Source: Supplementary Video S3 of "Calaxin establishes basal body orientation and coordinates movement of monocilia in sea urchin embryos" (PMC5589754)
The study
The authors use embryos of the Japanese sea urchin Hemicentrotus pulcherrimus, whose outer cells each carry a single motile cilium, to ask how the beating of many separate cilia is regulated during development. They film swimming and ciliary beating at different ages and test the role of calaxin, a calcium sensor protein associated with outer arm dynein.

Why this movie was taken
It is part of the basic description of untreated embryos, here just after hatching (14 hours post fertilization); a companion movie shows a 24 h embryo. Single panel, phase contrast, no fluorescent marker. For such recordings embryos were held between slide and coverslip (58 µm spacer) and filmed with a high-speed camera at 200 frames per second; the movie plays at 0.15X speed. The authors note that the anterior-posterior axis is not clear at this age. No clock, scale bar or labels are printed; black side bands are empty.

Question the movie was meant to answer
How do individual cilia beat at this stage, and in which directions relative to one another and to the embryo?

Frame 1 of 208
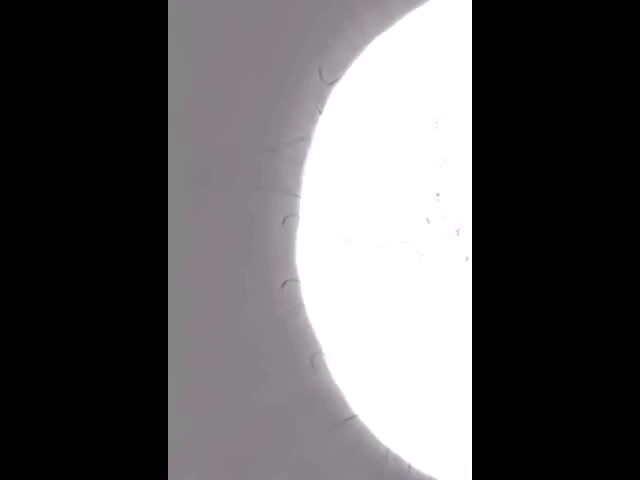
The hatched embryo is a hollow ball of epithelial cells, each carrying one motile cilium, and these cilia together propel it through the water. Inside each cilium, dynein arms slide the doublet microtubules of the axoneme past one another, and the cilium's structure converts that sliding into bending. From other work, such cilia usually sweep out nearly straight in an effective stroke and return curled close to the surface. Calaxin, a calcium sensor on outer arm dynein, could adjust this waveform. Useful thrust also requires neighbouring cells to orient their strokes consistently, and at 14 h the body axis offers no clear reference, so this untreated embryo shows how far that order has developed.

Here roughly ten cilia project in profile along the edge of the overexposed embryo, and they are at different bend states. Two neighbours at mid-edge are hooked the same way, while a cilium farther along the upper flank curls the opposite way. Others between and below them stand straighter, with faint ends that are probably moving fast or leaving the focal plane. The cilia are therefore not all in one phase, but a single frame cannot tell whether opposite hooks mean opposite beat directions or different moments of the same cycle.

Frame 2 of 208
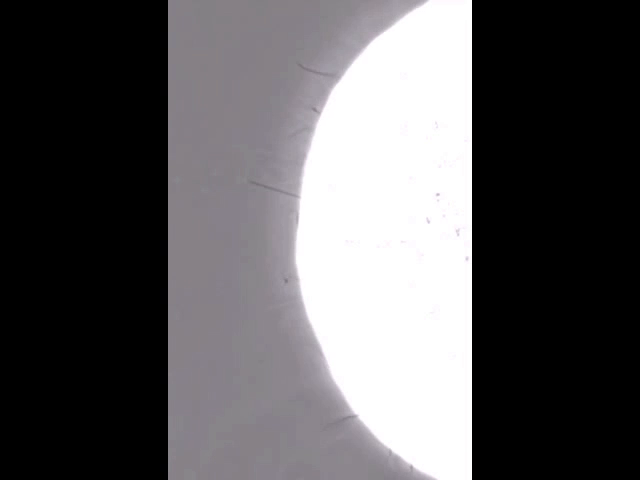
Neighbouring cilia pass through different parts of their cycles within a single image step, about 15 ms at the stated playback speed. The hooked cilium on the upper flank has opened into a long, gently curved rod, its tip swinging out from the surface, as expected when a recovery bend runs out toward the tip and the cilium becomes ready for its effective stroke. Below it, a cilium that was mostly faint now stands straight and sharp along its length, so it is in focus and probably moving little at this instant.

The next cilium has lost its hook, leaving only a short dark streak against the surface, probably a fold close to the cell. Its similarly hooked neighbour now shows mainly a dark spot, perhaps a segment seen end-on, which would mean it bends partly out of the image plane. The two matching hooks therefore did not stay in step. The straight cilium on the lower flank changed little. Stroke directions still need full cycles.

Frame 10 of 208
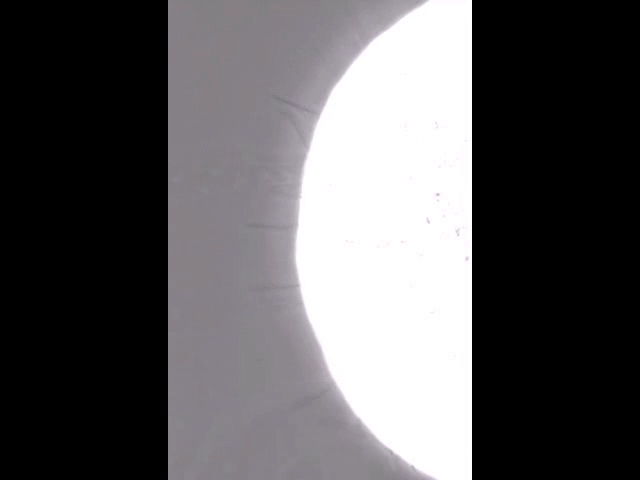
The full stroke now begins to resolve. A cilium on the lower flank, first in focus here as a curved rod leaning toward mid-edge, swings as a nearly straight rod through perpendicular and then leans toward the lower flank, as expected for an effective stroke. Its neighbour farther down behaves differently: relative to the cell surface it began tipped slightly toward mid-edge, then kinked near its base with the outer part turned toward mid-edge and folded against its cell, the likely start of recovery. That bend is opposite in sense, so the two may not share a stroke direction.

At mid-edge, the folded streak and the dark spot both opened into long, straight cilia whose tips then moved toward the lower flank. This supports recovery bends unrolling before the power stroke, probably as dynein activity switches between sets of doublets. These two cilia and the upper of the lower-flank pair thus share a stroke direction but not a phase. Two cilia above them have also extended, but their strokes remain unresolved.

The movie holds each camera image for about three frames, so this interval contains only three new ones, about 45 ms at the stated playback speed.

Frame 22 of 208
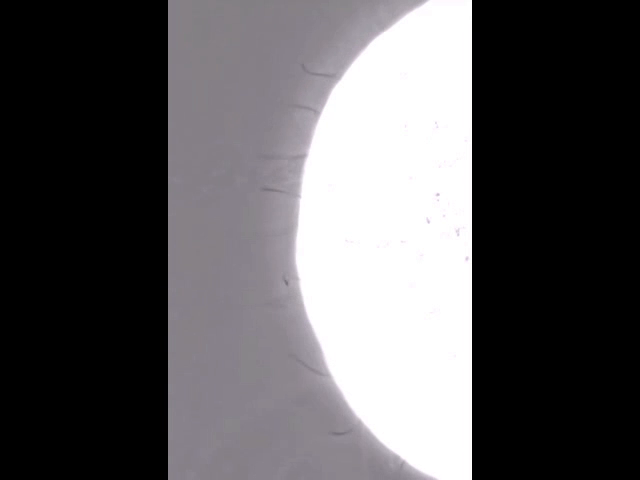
A full beat cycle can now be followed. The lower-flank cilium that had just finished its effective stroke drops toward its cell, forms a tight bend near its base with the distal part still pointing down the flank, then unrolls into a long rod leaning back toward mid-edge, ready to strike again, about 90 ms after it last held that pose. At mid-edge, what appears to be the same cilium repeats its earlier hook and dark spot after about seven images, or 105 ms, just under 10 beats per second.

The highest cilium forms the mirror-image bend, which moves from base toward tip while its end points up the flank. Its recovery, and so probably its effective stroke, therefore runs opposite to its lower neighbours', not merely out of phase. Several cilia between them swing nearly straight toward the lower flank. The lowest cilium instead swings fairly straight toward mid-edge, perhaps a reversed stroke or an out-of-plane recovery. Neighbouring cells probably have not yet aligned their basal bodies; in sea urchin embryos the basal foot points in the direction of the stroke (PMC11393834).

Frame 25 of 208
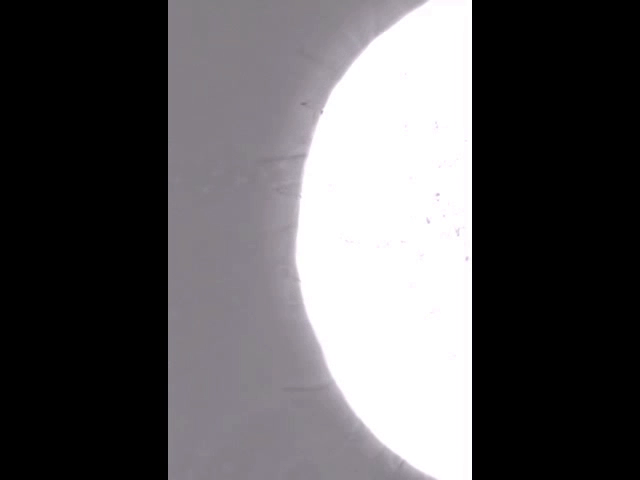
The cilia keep cycling independently: over what is effectively one new camera image, about 15 ms, neighbours enter different phases. The lower-flank cilium poised after recovery now begins another effective stroke, swinging about 40° down the flank while becoming straighter. It has not yet reached perpendicular. That straightness probably reflects dynein-driven bending concentrated near the base, so the whole shaft pushes water.

The highest cilium has lost its hook and shows only as a faint, straighter rod that has shifted up the flank. This tentatively supports the opposite stroke direction inferred earlier, although blur or defocus hides its full path. The cilium just below it shrinks to a dark spot joined by a thin trace to its cell, while another near mid-edge changes from a rod to a faint loop; both are probably folding into recovery, partly out of plane. The cilium between those two stays extended. The embryo outline barely moves, so these changes reflect ciliary motion.

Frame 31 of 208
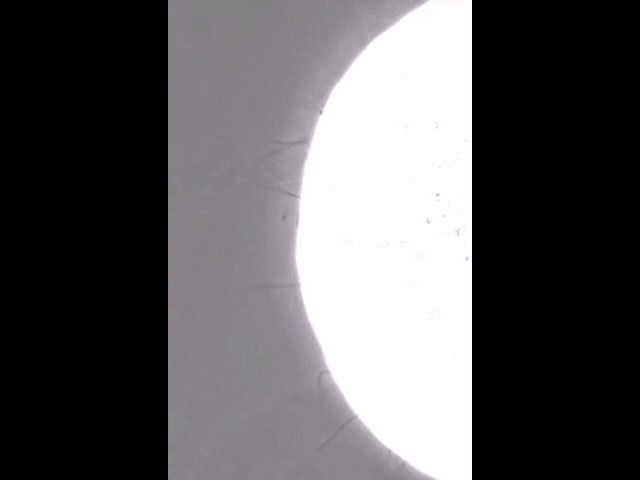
Recovery and effective strokes now alternate among neighbours over just two new camera images, about 30 ms. The lower-flank cilium that had begun its effective stroke fades from view, then reappears sharply bent near its base with its end pointing down the flank. It has therefore entered recovery, although the end of its sweep was too fast or too far out of focus to see. At mid-edge, one cilium arches the same way, then shrinks to a dark spot and a short streak at its cell, the earlier sequence again.

The cilium just above, seen before as a faint loop, unrolls into a rod leaning up the flank, supporting recovery. One below also extends, then turns slightly down the flank, probably starting its effective stroke.

Near the upper flank, a basal curl with its end pointing upward opens beside an extended rod. This mirror-image bend adds evidence for mixed recovery directions, but overlap hides whether one or two cilia are involved.

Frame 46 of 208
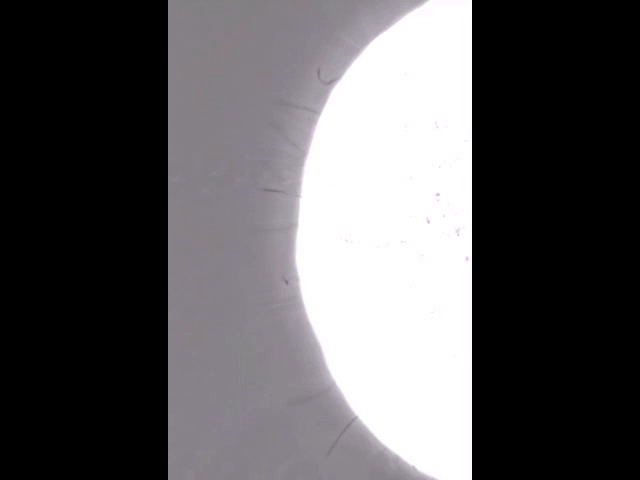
The lower-flank cilium completes recovery and strikes again over about five new camera images, roughly 75 ms: its basal bend persists, fades against the cell, opens leaning toward mid-edge, then swings down the flank. It strikes again about 90 ms after its last effective stroke began, near 11 beats per second. At mid-edge, one cilium unrolls from its dark spot and begins its own stroke, while the next one down hooks and shrinks to a similar spot, so they share a waveform but not a phase.

The lowest cilium swings toward mid-edge and bends, foreshortens, vanishes, and reappears as a rod leaning down the flank, which favours a reversed stroke, although out-of-plane motion remains possible. The highest cilium again forms its mirror-image hook. Between it and mid-edge, one cilium unrolls from against the surface, leans upward and rotates toward the lower flank, joining the majority; another opens leaning upward but turns only a few degrees, so its beat is probably tilted out of plane. Reversed beating therefore looks like a property of individual cells, probably set by basal body orientation.

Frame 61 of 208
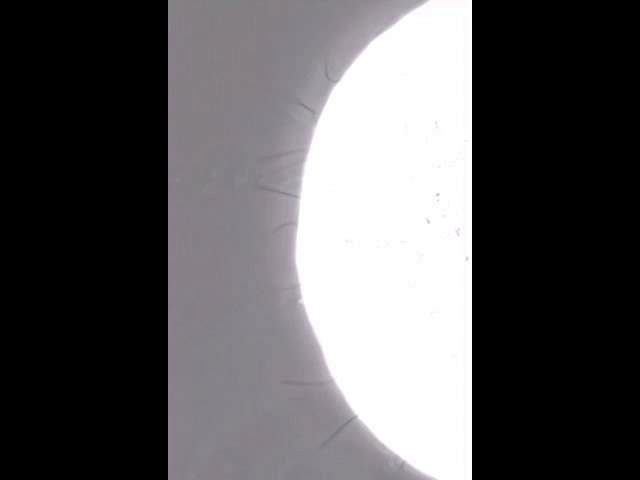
Close to one beat of the lower-flank cilium passes in about 75 ms, and both stroke directions repeat cell by cell, which suggests that each cell holds its direction while running its own phase. That cilium ends its sweep close to the surface, keeps a tight basal bend for about two camera images, unrolls toward mid-edge, then rotates about 45° within roughly one image as its next effective stroke begins. At mid-edge, a dark-spot cilium likewise extends and turns down the flank.

The lowest cilium again swings toward mid-edge, shrinks to a spot, fades and returns leaning down the flank. The highest unrolls into a rod with an upturned tip, fades during its presumed stroke, then re-forms its mirror-image hook. This repetition strengthens the case for reversed beating, although neither path is fully in focus. Between them, one cilium rotates toward the lower flank over most of the interval, so sweep speeds also differ, unless it is tilted out of plane.

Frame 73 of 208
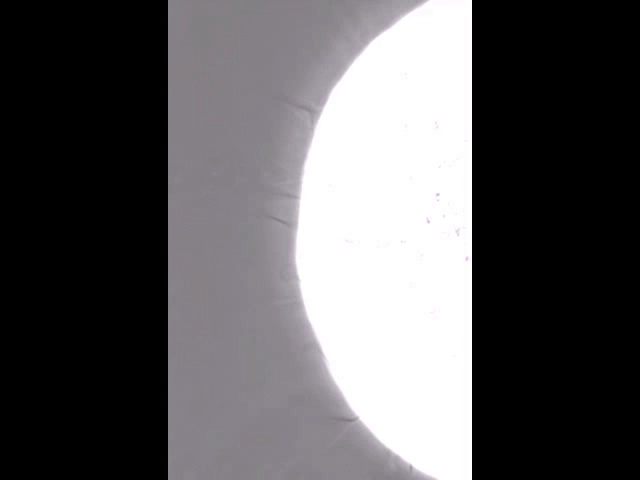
Effective and recovery phases differ clearly in speed here. The lower-flank cilium sweeps from a lean toward mid-edge to a tight basal bend pointing down the flank in about two new camera images (30 ms), passing perpendicular as a blurred rod. It then keeps that bend for about two images, rounding it into a compact hook before fading against its cell. Folding close to the surface probably reduces backward drag. At mid-edge, one cilium tightens its hook, vanishes at its cell and re-extends leaning up the flank. The next one down arches 15–30 ms later, shrinks to a dark spot and forms a faint loop, so it shares the waveform but lags in phase.

The highest cilium again moves its mirror-image bend from base to tip, supporting a reversed orientation. The lowest turns toward mid-edge as a straight rod, about 30° over 45 ms, then bends near its base with the outer part turned toward mid-edge. That is the mirror image of its neighbour's sweep and basal bend, so it fits a reversed stroke running into recovery, slower than before, though a tilted beat plane is not excluded.

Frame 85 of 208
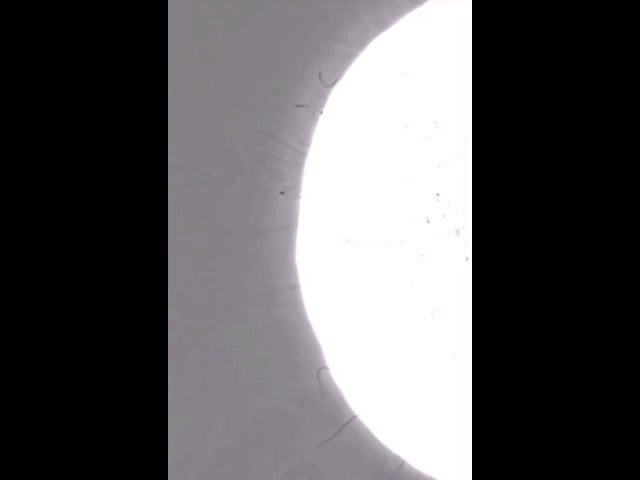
Neighbouring cells keep running separate beat cycles over about four new camera images (60 ms). The lower-flank cilium unrolls from its cell leaning toward mid-edge, sweeps close to perpendicular within about one image, blurs, and ends sharply bent near its base with the shaft pointing down the flank. The fast, fairly straight sweep and the abrupt basal bend fit dynein activity switching sides of the axoneme to begin recovery.

At mid-edge, two extended cilia turn some 20–30° down the flank, while the one just above them shrinks to a dark spot, probably folding out of plane; it had stayed extended for about 130 ms, longer than in its earlier beats. A cilium near the upper flank lifts from the surface and rotates gradually in the same majority direction.

The highest cilium re-forms its mirror-image hook, so its reversed orientation persists. The lowest one shrinks, vanishes, then returns leaning down the flank and rotates about 20° toward mid-edge in one image, nearly straight. That repeats its reversed cycle, although a tilted beat remains possible.

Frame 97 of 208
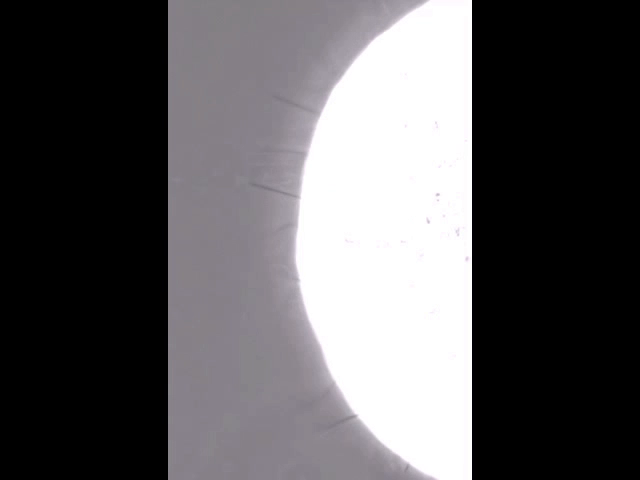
Recovery and effective strokes pass through the cells one by one over about four new camera images (60 ms), and the reversed beat of the highest cilium becomes clearer. Its mirror-image hook unrolls into a rod leaning toward mid-edge, which then rotates up the flank, nearly straight, before disappearing. This is the best view so far of its effective stroke beginning in the direction its recovery predicted.

The lower-flank cilium does the opposite: it folds compactly, unrolls toward mid-edge, then swings down the flank, blurring near perpendicular. At mid-edge, the dark-spot cilium retracts to a faint streak and reopens as a straight rod, held almost still for about one image, poised to strike. A cilium below it hooks down the flank as the first unrolls, again out of phase. Near the upper flank, a short curl with an upturned end again crosses an extended rod, perhaps a second cilium recovering in mirror image.

The lowest cilium stays extended and slows, turning only about 10–15° farther toward mid-edge, past perpendicular. Its stroke therefore looks prolonged rather than completed, unless the beat is tilted out of plane.

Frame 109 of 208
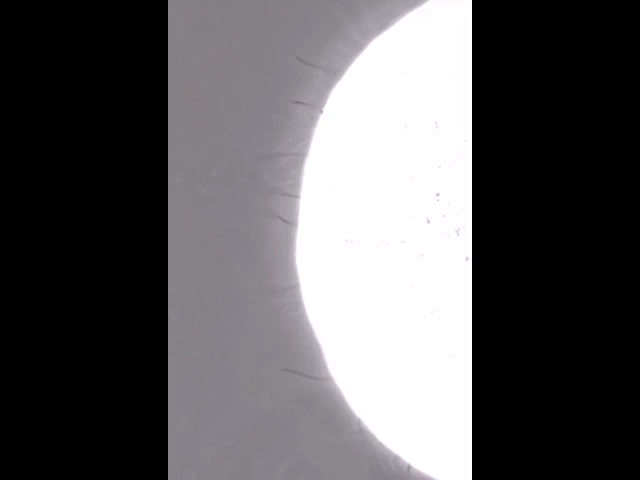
The lowest cell finishes its prolonged stroke and recovers in mirror image to its neighbours, which supports a reversed beat. Over about four new camera images (60 ms), its rod bends near the base with the distal part turned toward mid-edge, then shrinks to a short dark streak and almost vanishes at the cell, though tilt still hides the full path. It had stayed extended for about 100 ms, roughly twice as long as in its fastest beats, so its cycle lengthened mainly in the extended phase.

The highest cilium tightens the same kind of hook and unrolls into a nearly straight rod with an upturned tip. The lower-flank cilium between them hooks down the flank, flattens against its cell and unrolls toward mid-edge, a whole recovery in about 45–60 ms.

At mid-edge, one cilium folds through its dark spot and reopens while the next one down extends and sweeps down the flank. The dark-spot cilium that had just reopened rotates only slightly, so its stroke is slow or tilted.

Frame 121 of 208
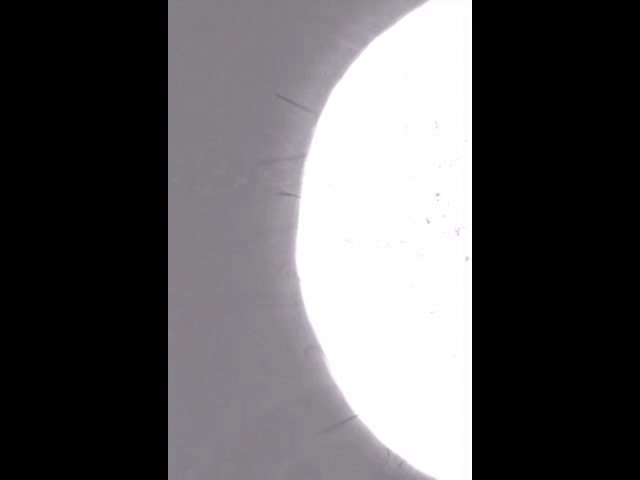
The lowest cell now supplies the other half of its reversed cycle. After its mirror-image recovery, its cilium reopens as a rod leaning down the flank, then rotates toward mid-edge about 20° in one camera image and progressively less in the next two, ending just past perpendicular. Its upper neighbour meanwhile beats the opposite way: it sweeps as a blurred rod from leaning toward mid-edge to leaning down the flank, bends sharply at its base, then rounds into a hook and fades, all in about 60 ms. Adjacent cells therefore probably have oppositely oriented basal bodies, though the lowest stroke slows early and may be tilted.

At mid-edge, one cilium unrolls, turns slowly down the flank and fades while the next one down arches and folds through a dark spot, so phases remain independent. On the upper flank, one cilium collapses and re-extends as a straight rod, while the next stays extended and turns only a few degrees. The highest cilium vanishes at its expected stroke, leaving that path unseen.

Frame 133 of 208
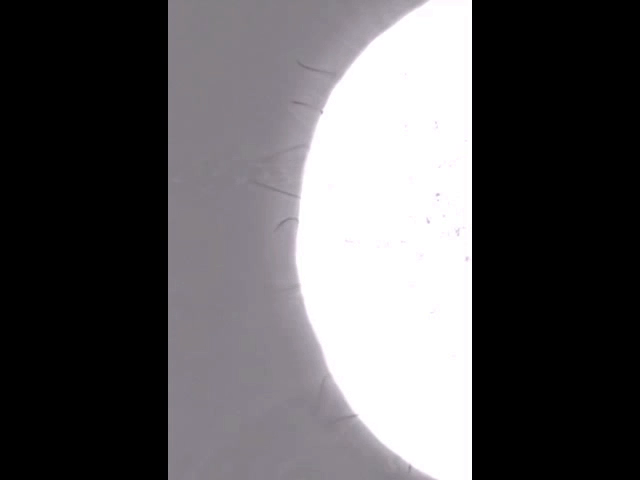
Opposite beats run side by side again, and each cell keeps the direction it had before. Over about four new camera images (60 ms), the lower-flank cilium unrolls leaning toward mid-edge, sweeps down the flank as a nearly straight rod, blurs, and is sharply bent at its base again, ready for recovery. The highest cilium reappears already bent with its end pointing up the flank, tightens into a compact hook, then opens in one image into a rod with an upturned tip. Its effective stroke again goes unseen.

Just above the lower-flank cell's stroke, another cilium extends and turns down the flank. Farther up at mid-edge, the dark-spot cilium folds and reopens long and straight while the next one down arches into recovery, so majority-direction cells still differ in phase.

The lowest cilium creeps only about 15° toward mid-edge and has now been extended for about 100 ms. On the upper flank, one cilium grows shorter with a dark spot at its base, probably bending out of plane, and the next finishes a downward stroke drawn out over about 200 ms. Some cells thus stretch the extended part of the beat while the lower-flank cell keeps its pace; weaker dynein drive or a tilted, foreshortened beat could look like this.

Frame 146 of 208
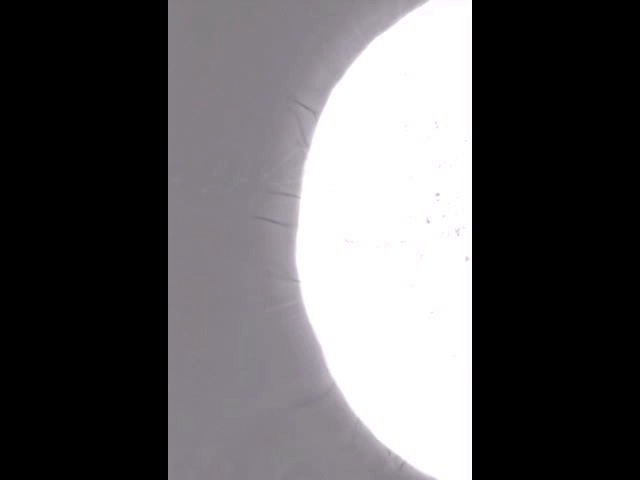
Several cells recover almost together, though their recoveries look like a short series rather than one beat. Over about four new camera images (60 ms), the arched cilium at mid-edge shrinks to a dark spot, folds against its cell, then lengthens into a nearly straight rod. The next one down, and another higher on the flank, bend and fold about one image later, and both reopen leaning up the flank. Flow coupling between neighbours could narrow such lags, but chance could too: the cilium between the upper two stays extended and rotates slowly.

The lower-flank cilium unrolls from its hook toward mid-edge, rotates about 35–50° in one image as its next stroke begins, and passes perpendicular as a blurred rod in the next. Its lowest neighbour bends, shrinks to a dark streak and vanishes, recovering again, partly out of plane, then faintly reappears leaning steeply down the flank. The highest cilium disappears right after its upturned-rod stage, as before, so its effective stroke probably leaves the focal plane or blurs.

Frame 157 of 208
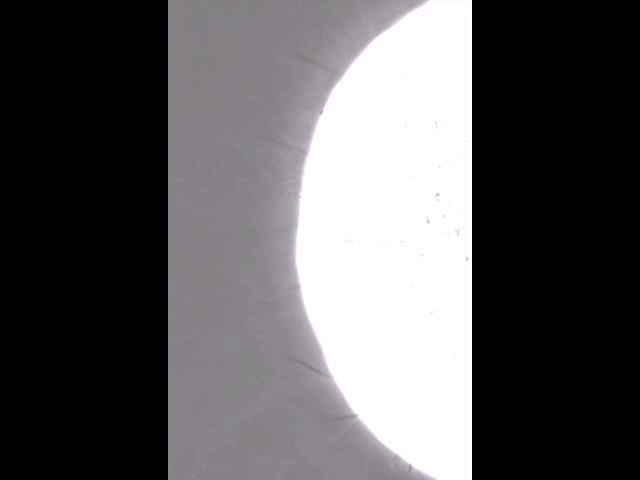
Both reversed cells strike here, at different times. Over about four new camera images (60 ms), the lowest cilium reopens as a straight rod leaning down the flank, then rotates about 40° toward mid-edge in three shrinking steps, roughly 20°, 15° and 5°, passing perpendicular. It stays nearly straight, so a reversed power stroke is likelier than a tilted recovery, though it is slower than its neighbour's. The highest cilium tightens its mirror-image hook, opens into a rod with an upturned tip, then straightens and starts up the flank.

Between them, the lower-flank cilium completes recovery, bending at its base, rounding into a hook, flattening and unrolling toward mid-edge. It therefore recovers while its lowest neighbour strikes.

The three cilia that had just recovered nearly together, two at mid-edge and one on the upper flank, now also turn down the flank together, so their near-synchrony lasts into the stroke. It does not include every cell: the mid-edge cilium between them shrinks through its dark spot and folds, and the upper-flank cilium nearest the highest one collapses to a spot. A short upturned curl also crosses the upper-flank rod, so a second, mirror-image cilium may overlap it.

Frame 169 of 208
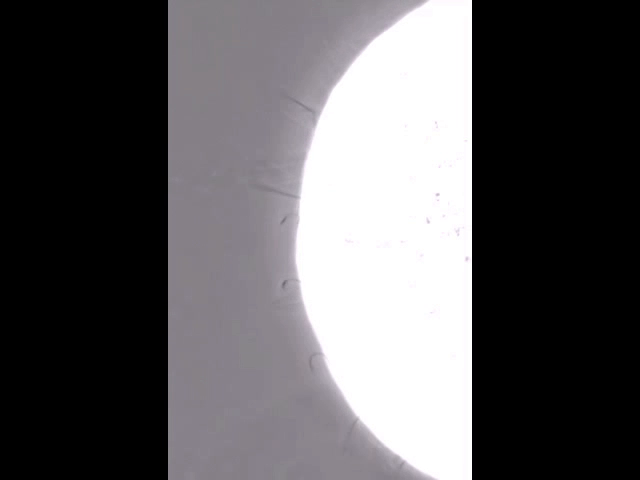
The three majority-direction cells that struck together now recover almost together, and the lower-flank cell falls in with them. Over about four new camera images (60 ms), the lower-flank cilium completes a nearly straight effective stroke, blurs past perpendicular, bends sharply at its base and rounds into a hook. One mid-edge cilium arches at the same time, the next one down curls about one image later, and the upper-flank cilium arches and folds alongside them. All these bends point down the flank. Flow coupling could bring them close, but the lower-flank cell beats faster than the others and may only be passing through their phase, and the mid-edge cilium just above is out of step, unrolling from its fold into a long straight rod.

The lowest cilium ends its stroke and folds with its distal part toward mid-edge. It almost vanishes, then reopens leaning down the flank, a reversed recovery while its neighbour strikes and bends the other way.

The uppermost of the majority cilia stays folded for 30–45 ms, then extends in two images. The highest cilium disappears as its upward stroke begins, so that path stays unseen.

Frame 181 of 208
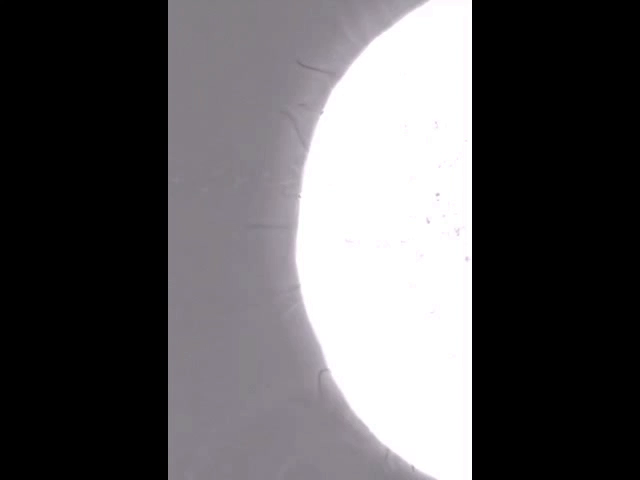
Near-synchrony again spreads into a sequence. Over about four new camera images (60 ms), the three cilia last seen hooked down the flank extend at different times: the lower-flank one first, a mid-edge one about one image later, and the next one up last. This resembles a short wave travelling against their stroke direction, but one pass cannot separate flow coupling from chance or from different beat rates. The lower-flank cilium sweeps, blurs and is already sharply bent at its base again.

The lowest cilium gives one of its clearest reversed strokes, rotating about 50° through perpendicular toward mid-edge in two images and bending as it arrives, then shrinking to a dark spot and nearly vanishing. This stroke is as fast as its neighbour's, and the two strike toward each other within about one image.

The highest cilium reappears in its mirror-image hook, carries the bend toward its tip and opens into a rod with an upturned end. On the upper flank and at mid-edge, two long cilia rotate only slightly before collapsing to dark spots, so their beat planes are probably tilted. These cells may differ in beat-plane angle as well as direction.

